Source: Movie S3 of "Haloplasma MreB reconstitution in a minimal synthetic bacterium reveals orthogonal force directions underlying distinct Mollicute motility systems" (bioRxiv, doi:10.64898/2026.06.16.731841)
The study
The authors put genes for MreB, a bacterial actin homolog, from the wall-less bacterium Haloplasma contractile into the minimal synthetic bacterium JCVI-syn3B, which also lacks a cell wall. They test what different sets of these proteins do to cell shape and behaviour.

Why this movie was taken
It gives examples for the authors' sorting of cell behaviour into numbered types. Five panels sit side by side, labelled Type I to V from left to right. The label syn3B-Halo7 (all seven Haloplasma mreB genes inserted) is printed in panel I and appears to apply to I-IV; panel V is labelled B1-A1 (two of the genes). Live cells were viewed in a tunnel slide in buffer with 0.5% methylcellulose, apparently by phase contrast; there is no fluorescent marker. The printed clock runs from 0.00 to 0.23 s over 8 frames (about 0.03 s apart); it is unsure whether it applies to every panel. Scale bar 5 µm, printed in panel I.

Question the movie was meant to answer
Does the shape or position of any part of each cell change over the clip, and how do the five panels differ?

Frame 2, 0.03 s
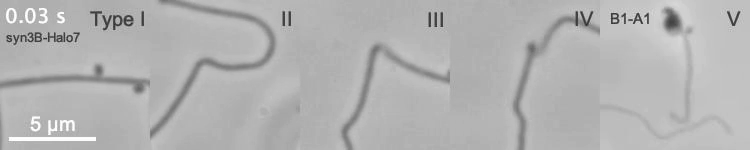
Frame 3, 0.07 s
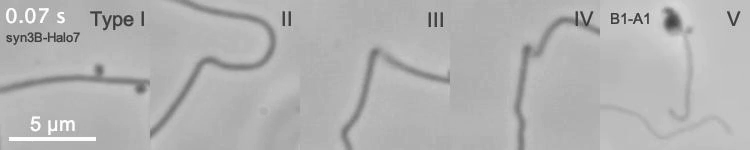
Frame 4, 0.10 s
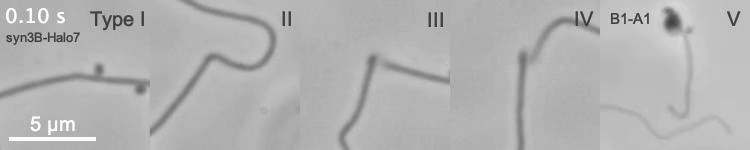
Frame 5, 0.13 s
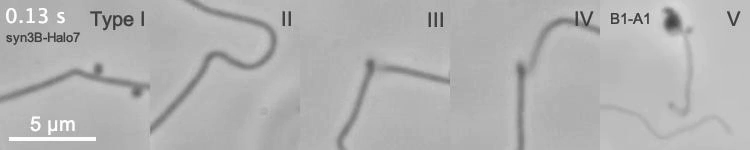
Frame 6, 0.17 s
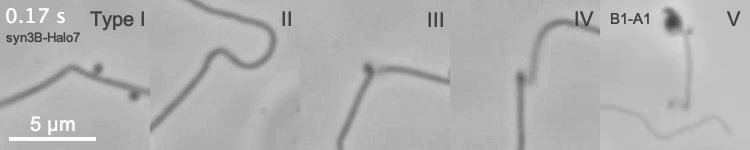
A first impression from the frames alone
The travelling fold becomes a parallel-sided jog of nearly constant width, as a compact one-turn loop moving along the cell would. By 0.20-0.23 s the cell runs down the leg, crosses a short link and continues the same way down the arm. The two sides are therefore offset parallels, not the antiparallel sides of a hairpin. The offset stays at about 0.5-0.7 µm (my rough reading) while the feature travels about 3 µm. A planar corner need not end with parallel sides, and a free elastic loop in a fluid should open. A small loop seen edge-on, with about one full turn of curvature or with stored twist, would enter and leave in the same direction and could keep its size under tension or with a preferred MreB curvature. This goes beyond a bend that moves: it could be a localised packet of bend or twist that carries itself through the cell. A planar pair of opposite kinks remains possible.

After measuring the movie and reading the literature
Travelling side-step in a cell: authors' moving loop
A sideways step about 0.6 µm wide runs along one threadlike synthetic bacterium and keeps its size, and the authors already describe, draw, count and model such a step as a small loop travelling along the cell.

What could not be shown comes first. One focal plane cannot prove a loop, and the one test for a full turn came out against it. A circle 0.6 µm wide would add about 1.3 µm of cell beyond the link (geometry). The extra darkness at the fold equals only 0.1-0.8 µm, below that in 7 of 7 frames. Phase contrast is not linear and focus changes, so this is a guide, not a refutation.

The shape itself is real. In panel IV the link is 0.50-0.65 µm and the offset 0.42-0.78 µm while the dark apex covers about 2.5 µm. The sides become parallel only in frames 7-8. Movie S5 holds a longer run of the same event. There the offset is 0.59-0.70 µm in 9 of 9 sampled frames, through travel, a halt of about 0.3 s and renewed travel.

All of this is one cell. Panels II, III and IV and the Halo7 half of Movie S4 match the same S5 cell. In the second event, in S4, the link stays at 0.65-0.89 µm, but the sides swing from parallel to about 90 degrees apart. Step size therefore holds in 2 of 2 events; lasting parallel sides in 1 of 2.

Some evidence favours a fold leaving the plane. The dark spot grows from a corner in panel III, which S5 shows to be the same sequence shortly before panel IV. Ordinary bends in panels I and II show no extra darkness, whereas the panel III spot gains up to 0.59 µm. The arm beside the panel IV fold pales to about 0.6 of the leg and recovers. A loop or partial turn is the best reading (about 70%); a pair of flat kinks remains possible (about 20%).

The paper already says this. It defines type III as a curve twisting into a loop and type IV as that loop moving along the cell, and counts both. It prints these frames. Figure 6A draws the loop side-on as two parallel stretches joined by a short link, and the rod model with travelling preferred curvature makes the same step. Figure 3 marks similar steps in other strains, and Figure 5 shows ribbons but measures no loop. Supplementary figures were not available.

The nearest other paper opened, PMC9663586, reports kinks of similar speed, but as helicity shifts. What remains is small: the width and the halt, in one cell. Whether tension, preferred curvature or twist sets the size is untested.

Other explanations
(1) Planar pair of opposite kinks travelling together, about 20%. For: the trace is a plain Z with the link nearly square to the legs; the full-turn darkness is missing; S4 sides diverge to 90 degrees at fixed link length. Against: pale arm, darkness excess, origin at a single corner. (2) Partial turn (about half a turn out of plane), inside the best explanation: half a circle 0.6 µm across gives about 0.35 µm excess (geometry), nearer to frames 2-6 than a full turn. (3) Membrane bulge or attached particle, about 7%. For: blobs sit on this cell. Against: the dark spot arises at a bend, travels, and in S4 passes from one end of the link to the other (by eye). (4) Focus or compression artefact, about 3%: the step is 10-12 px wide and was measured in 9 of 9 sampled S5 frames.

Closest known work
Nearest: the source preprint (10.64898/2026.06.16.731841; opened in part), same frames and same reading. What is left beyond it: the step width, its constancy and a halt of about 0.3 s, not found in the parts read. PMC9663586 (opened at passages): Spiroplasma MreBs and fibril in Mycoplasma capricolum, kinks at 10.8 ± 2 µm/s, similar speed, but helicity shifts in helical cells; bending of nonhelical filaments mentioned, no travelling loop in those passages. PMC8432965 (opened at passages): kinks between opposite-handed helices; Haloplasma switches between straight and corkscrew shapes. PMC9710875 (opened; the word search found only a reference): helical swimming of syn3B, per abstract. PMC13310577, PMC13310574 (not opened, abstracts seen in search): helicity switching.

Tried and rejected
A rectangular-box darkness budget gave 0.45-0.76 µm excess in all frames (computed from its two columns) but had no control; the controlled measure lowered frames 2-6 to 0.1-0.3 µm. Automatic apex pick failed in frame 1, so frame 1 was left out. A first automatic step finder in S5 gave 0.28-0.35 µm in frames 45-57 with arm tilts of -20 degrees or more that the pictures contradict, because its fit included the link; it failed elsewhere. It was replaced by rows read by eye from the a check pictures, which agrees with panel IV. Panel I did not match the S5 cell (r about 0.43). S1 montage too small. Searches on loops and rods found nothing closer.

